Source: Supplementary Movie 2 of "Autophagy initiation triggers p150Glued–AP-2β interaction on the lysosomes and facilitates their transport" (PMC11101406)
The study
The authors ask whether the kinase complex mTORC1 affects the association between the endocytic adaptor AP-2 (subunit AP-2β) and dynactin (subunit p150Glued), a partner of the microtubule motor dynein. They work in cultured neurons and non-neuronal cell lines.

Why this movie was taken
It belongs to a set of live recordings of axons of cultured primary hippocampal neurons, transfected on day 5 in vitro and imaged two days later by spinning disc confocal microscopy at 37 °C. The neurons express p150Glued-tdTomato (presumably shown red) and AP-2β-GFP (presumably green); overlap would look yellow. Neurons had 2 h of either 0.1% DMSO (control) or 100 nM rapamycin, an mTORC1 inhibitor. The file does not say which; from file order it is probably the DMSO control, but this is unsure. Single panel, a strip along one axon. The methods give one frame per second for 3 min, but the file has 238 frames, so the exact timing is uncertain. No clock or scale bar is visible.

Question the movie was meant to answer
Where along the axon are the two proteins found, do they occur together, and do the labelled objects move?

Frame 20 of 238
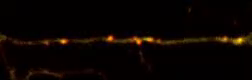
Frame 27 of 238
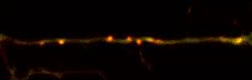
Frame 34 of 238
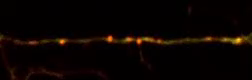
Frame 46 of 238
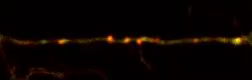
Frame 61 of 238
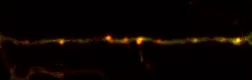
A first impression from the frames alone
A carrier gains AP-2β overlap while paused and resumes as a p150Glued-rich object, leaving AP-2β behind. Frames: the spot leaves the base p150Glued-rich (20-28), looks increasingly mixed while stalled (34-95) and is most AP-2β-balanced just before restarting (95). By 101 it has moved off p150Glued-rich, and AP-2β-rich signal stays on the shaft behind it. The difference persists through 108-138, after the spot has stopped, so channel delay during movement cannot be the whole explanation. Inference: AP-2β may load onto, or be lent to, paused dynactin cargo and be released or left behind at departure, making the association depend on pausing. A carrier simply parking over a fixed AP-2β patch is the main alternative. The branch-point carrier and soma-side cluster, which move with both proteins, show that any such rule is not general.

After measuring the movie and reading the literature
Carrier keeps AP-2β; greener look is probably overlap
A moving spot in a nerve fibre seemed to pick up one protein while resting and drop it on leaving, but in this one event it carried both proteins throughout and most likely looked greener only while crossing a greener patch that had formed beside it.

AP-2 can travel with dynactin on carriers moving toward the cell body. The first reader saw one carrier turn yellow while paused and reddish after leaving, and proposed that AP-2β loads at rest and is left behind.

What cannot be tested comes first: with compressed, display-scaled video of one event, and no bleaching or simultaneous raw channels, brief exchange cannot be told from overlap.

The movement is real: a creeping pause to about frame 92, a soma-ward run, and a stop beside a p150Glued-rich cluster. Movie 1, labelled DMSO, is a second rendering of the same event, not a repeat.

The proposed loading and shedding is not supported. AP-2β follows the carrier along its whole path in both renderings. After subtracting the same pixels without the carrier, the AP-2β/p150Glued ratio is flat in four of four pause stages in Movie 2 (0.46-0.48) and nearly so in Movie 1 (0.21-0.25). Just after the run it is not lower, under any of five references in either rendering. The vacated site returns to its earlier AP-2β level.

The real change is a short greening at frames 93-98, as the carrier crosses a patch with nearly twice its AP-2β/p150Glued ratio. Excess AP-2β summed over carrier and patch is no higher then than at frames 70-86, as expected if two existing signals merge. The reddish look afterwards fits the red-biased shaft beside the cluster; that is inference.

Three measurements go against this account. The patch is not a fixed landmark: it appears at about frame 56, during the pause, and fades after departure. The carrier dims in both channels as the patch appears. And the net ratio drifts down after arrival, to 0.39-0.52 in Movie 2 and 0.10-0.20 in Movie 1 by frames 121-140; later the renderings disagree. Total signal in the window rises in both channels when the patch appears, so the carrier alone did not supply it, but its origin was not seen.

No general rule emerges: pauses were greener in two of four rapamycin carriers and one of four DMSO carriers.

Fig. 1B-C appear to show this axon, with co-transport but no exchange claim. The nearest opened work reports retrograde AP-2 carriers, with most stationary axonal AP-2 puncta at synapses. A carrier with both proteins overlapping a transient AP-2β-rich patch is about 72% likely; nothing new is established.

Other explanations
1. The carrier loads AP-2β while paused and sheds it at departure (first reader): about 6%. For: raw tint rise at 80-96; AP-2β-rich shaft signal behind it. Against: 4 of 4 pause stages flat in net ratio, no fall just after departure under any of 5 references in either rendering, continuous green trace, no lasting deposit at the vacated site.
2. Exchange between the carrier and the patch, including material passing between them during the pause or a slow loss after arrival: about 14%. For: patch appears next to the paused carrier at about frame 56, with a fall in carrier R and G; patch fades after departure; net ratio declines to frame 140. Against: total excess in the window rises in both channels as the patch appears (R 2420 to 3398, G 1082 to 1645), so at least part came from elsewhere; the late decline is reference-dependent and the renderings disagree by 141-165.
3. Display or timing effects as the sole cause: about 8%. For: red clipped in 1,241 pixels; largest frame jumps every 15 frames; red ahead of green by 0.4-1.5 px at 99-103, which the flanking red cluster and green patch could also give. Against: offset near zero at 95-97 and the greening is in both renderings.
4. A general pause rule (tested separately): not supported. Net G/R pause vs move is higher in pauses in 2 of 4 rapamycin carriers (0.67/0.52, 0.58/0.53), equal in 1 (0.55/0.56) and lower in 1 (0.48/0.58). In DMSO it is higher in 1 of 4 (0.82/0.69), lower in 2 (0.80/0.87, 0.59/0.71) and equal in 1 (0.69/0.70).

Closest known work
Nearest opened: PMC5385568 (Kononenko 2017). Same: AP-2 puncta move mainly retrogradely in axons, and AP-2 forms a complex with p150Glued; over 80% of stationary axonal AP-2 puncta lie at synapses. Differs: AP-2μ with LC3 live, not AP-2β with p150Glued; more mature neurons; no pause-linked exchange in the passages read. PMC11101406 (source, opened): same axon, co-transport shown, exchange not. Abstract only, not opened: PMC10798859 (brief, stochastic dynein binding), PMC10690479 (AP1-bound membranes and dynein-dynactin). PMC10696895: abstract only; the read call returned an unrelated paper. Left as new: nothing established; only an unexplained transient AP-2β-rich patch beside one paused carrier.

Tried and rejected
Raw tint alone: mixes carrier with surroundings. Same-frame flanks as background: one flank is the green patch, the other the red cluster; this gave low net green (20-25) at 100-104, which taken alone would favour shedding, but the subtraction is biased. Frames 80-88 as reference for the greening: unstable (0.87 in Movie 2, 0.18 in Movie 1) because the patch was changing. Carrier at 99-101 against later frames gave 0.83 and 0.38, high because patch signal is still included. Branch-point arrival as control: 1.45 with a wide interval in Movie 2 because red clips; 0.32 [0.18-0.46] in Movie 1. Positive control: the same subtraction does detect a greener object, the patch. My first draft called the patch already there and the ratio constant; a check narrowed both. No near-duplicate frames. Two scripts failed.

